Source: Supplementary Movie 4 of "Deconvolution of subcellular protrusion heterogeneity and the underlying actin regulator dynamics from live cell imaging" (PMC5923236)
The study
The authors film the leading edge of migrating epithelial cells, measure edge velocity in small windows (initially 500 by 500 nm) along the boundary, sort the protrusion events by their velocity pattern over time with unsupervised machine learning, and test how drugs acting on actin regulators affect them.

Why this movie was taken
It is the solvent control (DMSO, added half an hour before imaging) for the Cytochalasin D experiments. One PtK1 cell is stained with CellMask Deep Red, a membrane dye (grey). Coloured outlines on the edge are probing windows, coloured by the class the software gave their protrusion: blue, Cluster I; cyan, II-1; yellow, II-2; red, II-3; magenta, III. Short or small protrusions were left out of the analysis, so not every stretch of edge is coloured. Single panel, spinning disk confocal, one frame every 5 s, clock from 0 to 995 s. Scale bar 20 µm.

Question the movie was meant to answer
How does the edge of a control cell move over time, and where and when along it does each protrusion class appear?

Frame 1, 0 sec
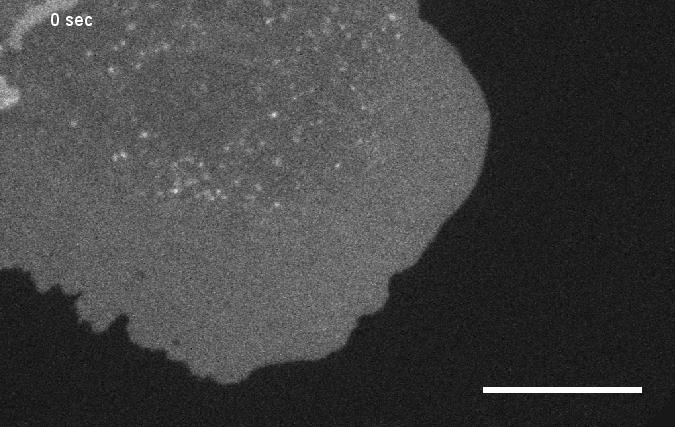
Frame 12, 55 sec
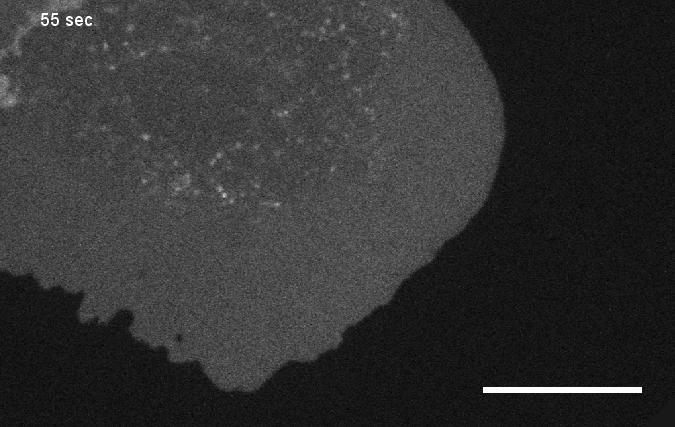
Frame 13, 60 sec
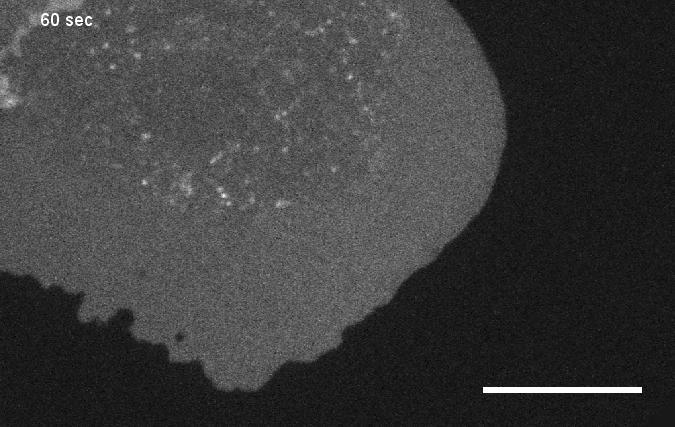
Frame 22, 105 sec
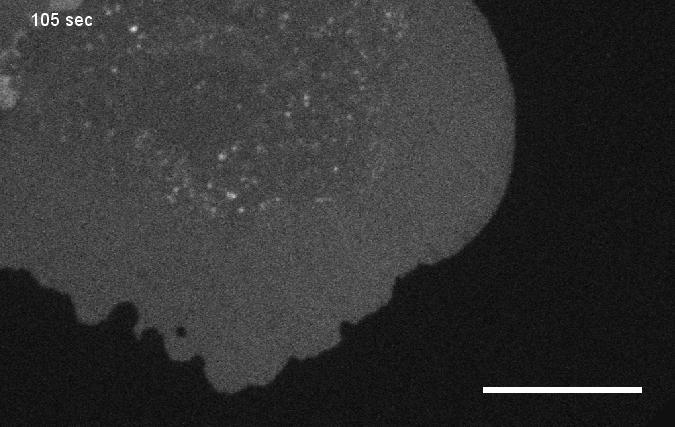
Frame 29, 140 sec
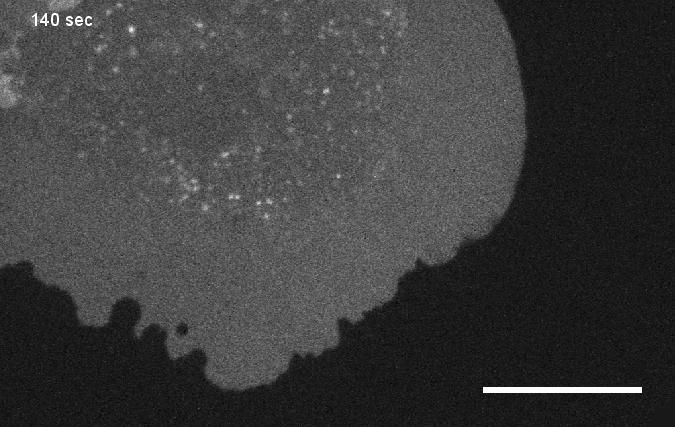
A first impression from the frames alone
A spontaneous hole opens in the lamella, widens, moves inward and joins the outside. Seen: a sub-micrometre pit darkens to near substrate level by 140 s, widens to about 2 µm, shifts inward and opens into a neighbouring bay at about 380 s. It starts inside continuous sheet, so it is not a closed-off bay. Inference: this looks like a perforation nucleating beside a retracting edge under tension, giving retraction a second route: opening from within and then merging with a bay. An edge-window analysis cannot see it until it breaks through, when it would register as a sudden edge jump. An unlabelled vacuole remains possible.

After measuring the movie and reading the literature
A hole widens inside a retracting cell edge
In one control epithelial cell, a tiny gap already present about 2 micrometres inside the edge widens into a clear hole, whose inner rim pulls back about as fast as one of the two neighbouring bays, until the strips around it thin to threads and the hole joins the outside.

What could not be tested comes first: there is no medium dye, z-stack, actin, myosin or adhesion label, nothing before frame 1, and no second DMSO cell. Cause and origin therefore stay open, and everything below is one hole in one cell.

A cell edge usually retracts by its outline moving inward. In this solvent-treated PtK1 cell one stretch also retracts from inside. A dark spot too small to resolve is visible in the first frame, about 2.3 µm behind the edge. Over 225 s it deepens from about half of the lamella signal to almost the level outside the cell, and widens to 2.1 µm. It persists and moves smoothly, and stage drift is unlikely, because the tip of lamella just beyond it stands nearly still for the first two minutes while the hole moves inward.

The membrane dye helps to decide what the gap is. A vacuole would leave two plasma membranes in the light path, so the signal should not fall below a tenth of the lamella; that is inference. The later frames support a true hole: the walls thin until only a Y-shaped thread separates it from the bays, and then gap and outside are one.

The first reader's account needs two corrections. The joining is not a break at 380 s: the left wall reaches half intensity by about 230 s, and threads remain until about 400 s. And a closed-off bay or old hole cannot be excluded as the origin, because the spot already exists when filming begins.

The rims show how it widens. The inner rim retreats at 1.07 then 0.99 µm/min, twice the outer rim, and keeps pace with the left bay (0.97, 0.96); both then rise to about 1.7. Against a simple shared front, the right bay is faster (1.5, 1.4). Against firm pinning, the outer rim moves and the tip later collapses at 2.6 µm/min. So differential retraction is seen; tension and adhesion are plausible but untested.

None of five other movies shows such a hole, although the detector finds nearly all planted ones. Each condition has one movie, so neither frequency nor a drug effect can be judged.

The text searched and Figs 2 and 6 do not show holes; Fig. 7 and the supplementary images were not opened. The nearest relative opened is the tension-driven endothelial macroaperture (PMC5490010; also). What remains is a new case of a known kind: a hole near a retracting epithelial edge that merges with the outside rather than closing.

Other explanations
1. Unlabelled vacuole: 0.05. With a membrane dye, a vacuole leaves dorsal and ventral plasma membrane in place and should not drop to 0.02-0.1 (inference). No bright rim is seen, and the gap is later bounded only by threads. A dimple or vacuole in the first ~45 s, before full darkening, is not excluded.
2. Remnant of a bay or fold closed off before filming, or an old hole reopening: 0.4-0.45 for ORIGIN only. The first reader's exclusion of this is not justified, since the spot exists in frame 1. For: necked bays do occur in another cell (Movie 2). Against: no seam or neck is visible in frames 1-5.
3. Particle or substrate defect under the cell: 0.02. The hole moves inward about 3 µm and its area grows about 17-fold from 15 to 225 s.
4. Noise, compression, bleaching, focus: <0.01. Persistent, smoothly moving, and normalised frame by frame.
5. Solvent or light damage: cannot be judged. One DMSO cell was filmed here; the DMSO-free movies show no hole, but each condition has one movie.

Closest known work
PMC5490010 (opened at passages), the nearest: transendothelial macroapertures described as cellular dewetting: a hole nucleates in a thin sheet, tension widens it, line tension from an actomyosin cable stops it, and it can close. Same: a through-hole opening in a thin adherent cell. Differs: endothelial, toxin-triggered, internal, stops or closes. What is left as new: one case in a solvent-control PtK1 cell, about 2 µm from a retracting edge, that keeps widening and joins the outside.
PMC10959525 (opened at passages): RhoA inhibition and caveolae loss increase such tunnels via reduced cell height; force can open them without RhoA inhibition, so a toxin-free hole is not new in itself. Different cell and trigger.
PMC8185649 (opened at passages): WAVE complex enriched at endothelial holes in Y27632-treated cells as they seal. Differs: closure, not merging.
PMC3639391 (tried, not in the open collection): recalled only as a lead on cellular micro-wounds.
Searches for holes in a retracting epithelial lamella found no closer match, but they cover titles and abstracts only; such holes may well be shown in older motility papers.

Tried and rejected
First hole detector (Otsu with local normalisation) gave many false hits near bright vesicles and nuclei; replaced by background/lamella histogram peaks and checked with planted holes. Component values from frame 67 on in a check are invalid because the lamella reference region failed; not used. Core values after frame 46 in a check use a frozen position and are not used. Dark spots at the upper left of the main movie (minimum relative intensity about 0.38-0.5) are dim intracellular areas, not holes. Rejected as too strong: 'outer tip stays pinned' (true for about two minutes only) and 'moves like the bays' (true for the left bay only). The prediction that HACKS would record a sudden edge jump was not tested: velocity maps of this cell are not given, and no coloured window lies at the hole during its life in the views inspected. The gradual, threshold-dependent joining makes a single clean jump uncertain.

